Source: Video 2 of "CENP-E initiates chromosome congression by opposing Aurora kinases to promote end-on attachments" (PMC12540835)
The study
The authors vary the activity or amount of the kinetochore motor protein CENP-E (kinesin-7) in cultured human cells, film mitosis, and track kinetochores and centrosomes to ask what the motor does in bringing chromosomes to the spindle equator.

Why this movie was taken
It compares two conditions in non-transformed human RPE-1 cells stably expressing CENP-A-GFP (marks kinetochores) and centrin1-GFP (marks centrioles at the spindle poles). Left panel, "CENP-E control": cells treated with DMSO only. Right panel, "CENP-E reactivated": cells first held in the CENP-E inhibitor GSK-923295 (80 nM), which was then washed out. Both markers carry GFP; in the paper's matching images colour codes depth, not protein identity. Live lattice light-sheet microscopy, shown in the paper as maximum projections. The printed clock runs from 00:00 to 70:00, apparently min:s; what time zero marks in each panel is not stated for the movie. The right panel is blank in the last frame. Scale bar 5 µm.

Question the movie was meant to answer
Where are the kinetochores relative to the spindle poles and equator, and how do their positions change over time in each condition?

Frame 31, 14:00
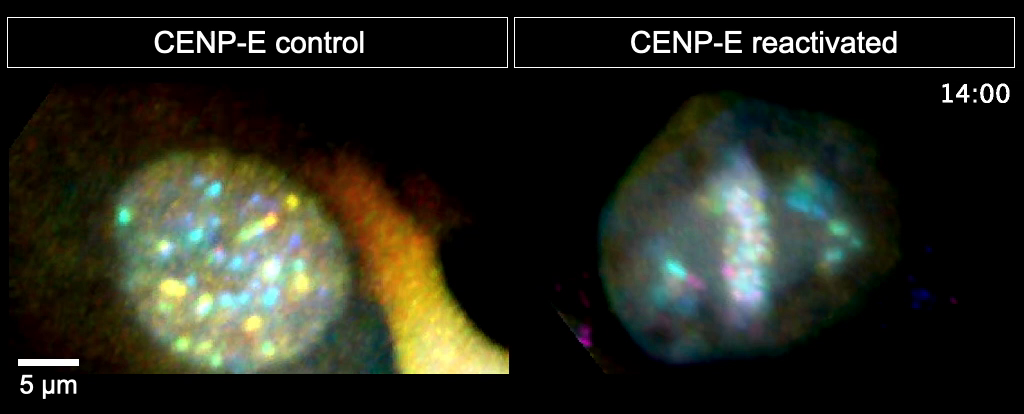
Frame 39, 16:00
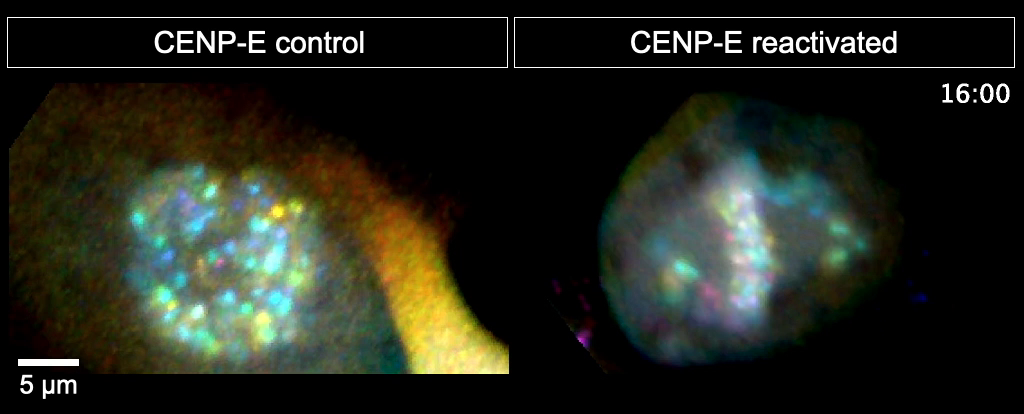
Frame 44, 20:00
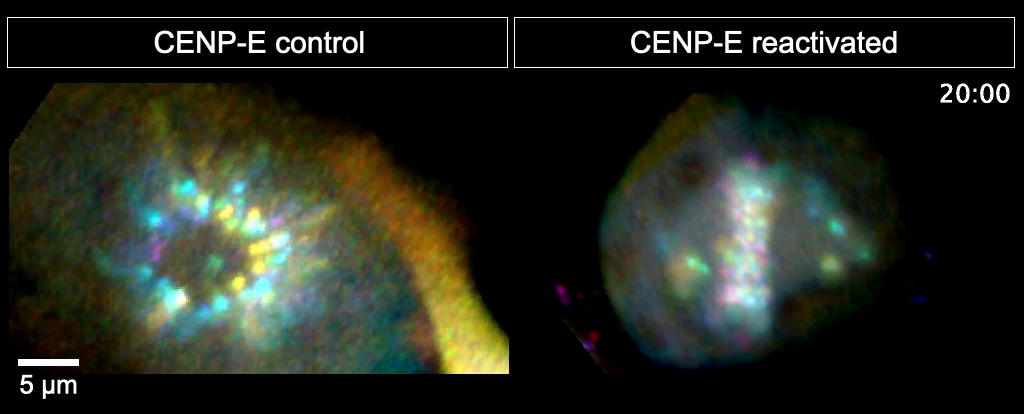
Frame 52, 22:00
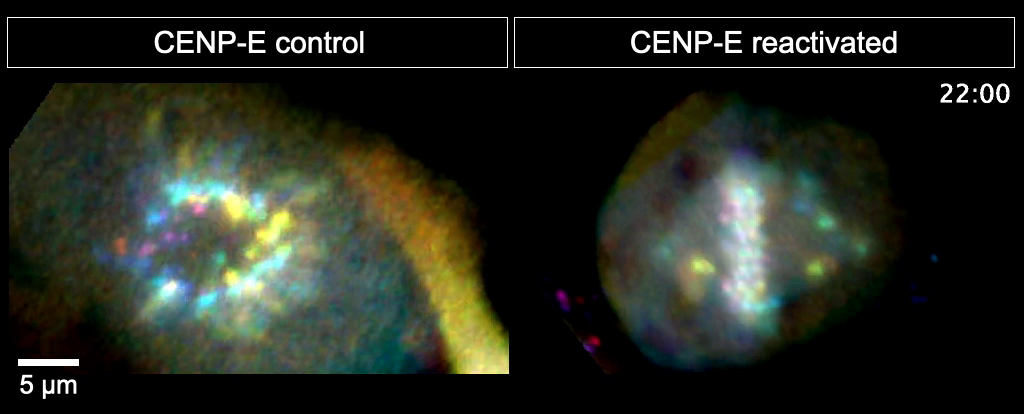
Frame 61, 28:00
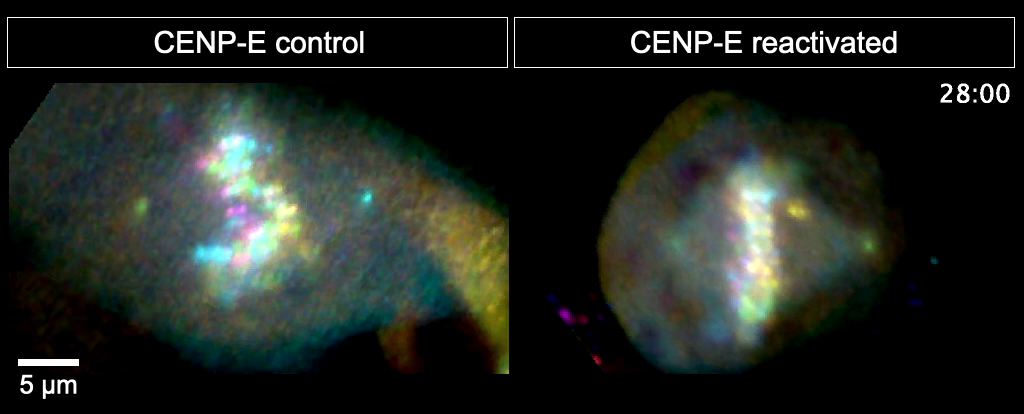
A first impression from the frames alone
Stranded chromosomes start congression one by one, and several speed up only near the equator. Seen: the stranded sets make little net progress until about 12:00. They then leave at different times between 12:00 and 28:00, with paces from about 0.3 to just over 1 µm/min. The two right-hand clusters creep first and are fastest late. Known: CENP-E is a plus-end-directed kinetochore motor, and end-on attachment lets fibres pull a chromosome to the equator. Inference: a motor restored in the whole cell would be expected to start all sets moving at similar times. Staggered starts point to a local event at each kinetochore, such as a stable end-on attachment or loss of local Aurora kinase activity. The motor may therefore matter more for starting movement than for carrying the chromosome the whole way.

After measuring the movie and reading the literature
Stranded chromosomes depart separately after motor restart
In one cell, after the chromosome motor CENP-E was switched back on, chromosomes stuck near the spindle poles left for the middle at different times and moved slowly before moving fast, a pattern the source paper already plots for many cells and links to attachment to microtubule ends.

The movie cannot show why a chromosome starts: it carries no attachment marker, and in the one other plain-washout movie three of three trackable polar groups started close together. What follows applies to one cell.

In that reactivated cell a metaphase plate already exists and several chromosomes remain near both poles. I fitted the plate at each real time point and followed seven bright kinetochore groups in projection. There is one image every two minutes, so start times are coarse.

The observation holds. From 8 to 12 min no group advances more than 0.8 µm. Three groups then leave at about 12-15 min and two at about 20-23 min; the other two cannot be ordered. A common start fits worse even after a penalty for extra parameters, without the one doubtful track, and on the right side alone; none of 100 simulated common starts matched it. Gradual acceleration could still mimic distinct starts. Average speed rises from 0.07 µm/min beyond 6.5 µm to about 0.55 within 4.5 µm. 'Only near the equator' is too strong, because one late group accelerates at about 7 µm and peaks mid-path.

The interpretation is partly supported. Staggered starts do not by themselves exclude motor transport. Groups farther from the equator left later (Spearman 0.81, p 0.035), although distance from the pole was not significant. Position alone misses four of six scorable tracks, one by 13 min. A local switch whose odds depend on position fits best, as inference. Aurora B inhibition at washout did not significantly change alignment, and Mad2 falls even on pairs that stay polar, so neither local Aurora loss nor Mad2 loss alone explains the starts.

The source paper already contains the finding. Its text cites this movie for a slow phase followed by a fast phase. Fig 1d and Supplementary Fig 1a plot reactivated tracks leaving at many times. Its conclusion, that CENP-E starts congression by promoting end-on attachment but does not carry the chromosome, is the reader's inference. It rests on Mad2, attachment imaging and Astrin, and equal speeds with and without CENP-E. The companion paper PMC12540731 reports that starting becomes likelier farther from the centrosome, less so after reactivation.

What remains is small: spread starts after reactivation are plotted but not discussed in the text I read, and the order within a cell would need 3D tracks with an attachment marker. The result is real and already explained by the authors.

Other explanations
1. Position alone sets the start (pole distance, Aurora A gradient, microtubule geometry). About 0.2 as the whole cause. For: later break goes with larger equator distance (Spearman 0.81, permutation p 0.035, 7 tracks); the companion paper finds the same rule; in Supplementary Fig 4a pairs that aligned began closer to the equator on average (about 5 µm) than those that stayed polar (about 6.5 µm) (read by eye). Against: pole distance itself is not significant (-0.67, p 0.12). A leave-one-out position-only model misses right lower by 13 min (predicted 39, observed 26), right middle by 6, left lower by 5 and left magenta by 4.5, but places left upper and right upper within 1.5 min; right dim is not decided because its track ends at 24 min.

2. Motor-driven gliding, with waits for a suitable microtubule. About 0.1. For: staggered starts do not exclude it, and the first reader's premise that a restored motor predicts simultaneous starts is not decisive. Against: Fig 1e and Fig 3. Not tested in this movie.

3. Uneven inhibitor release within one cell. About 0.02. Not tested; a small molecule should equilibrate quickly (inference).

4. Projection, rotation or cluster-splitting artefact. About 0.03 for the whole pattern. Most tilt change ends by 8 min and a common start with measured noise does not reproduce it. Single onsets remain soft, and gradual acceleration could mimic distinct starts.

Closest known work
PMC12540835 (source, opened): same movie, same biphasic paths, same initiation-not-transport conclusion. Differs only in not describing the order of departure within one cell, in the parts read.

PMC12540731 (companion paper, opened, passages): nearest other paper. Likelihood of starting rises with distance from the centrosome, particularly without CENP-E and less after reactivation. Same direction as here; differs in pooling confocal tracks.

PMC4282051 (opened, passages): two routes, CENP-E sliding and depolymerisation-coupled pulling of kinetochores bioriented near the pole; CENP-Q and CENP-E depletion in HeLa cells, not washout.

PMC3748344 (opened, passages): CENP-E motor activity is needed for lateral-to-end-on conversion; not congression timing.

PMC10474297 (abstract only): CENP-E activation by Aurora kinases and corona disassembly.

Left as new: at most the residual difference between kinetochores in one cell after allowing for position.

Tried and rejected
A common start was rejected on fit, BIC and simulation, also without the doubtful left-upper track. A position-only model failed in 4 of 6 scorable tracks. A first Mad2 tracker in Video 4 collapsed neighbouring groups and was replaced by one-to-one linking, which still loses the right-lower group. Strong stagger as a general rule after washout was dropped, because three Video 4 groups start together. Peaks could not be linked without hand choice near the plate. Video 3 was judged by eye and Video 5 was not tracked, as no panel is a plain washout cell.

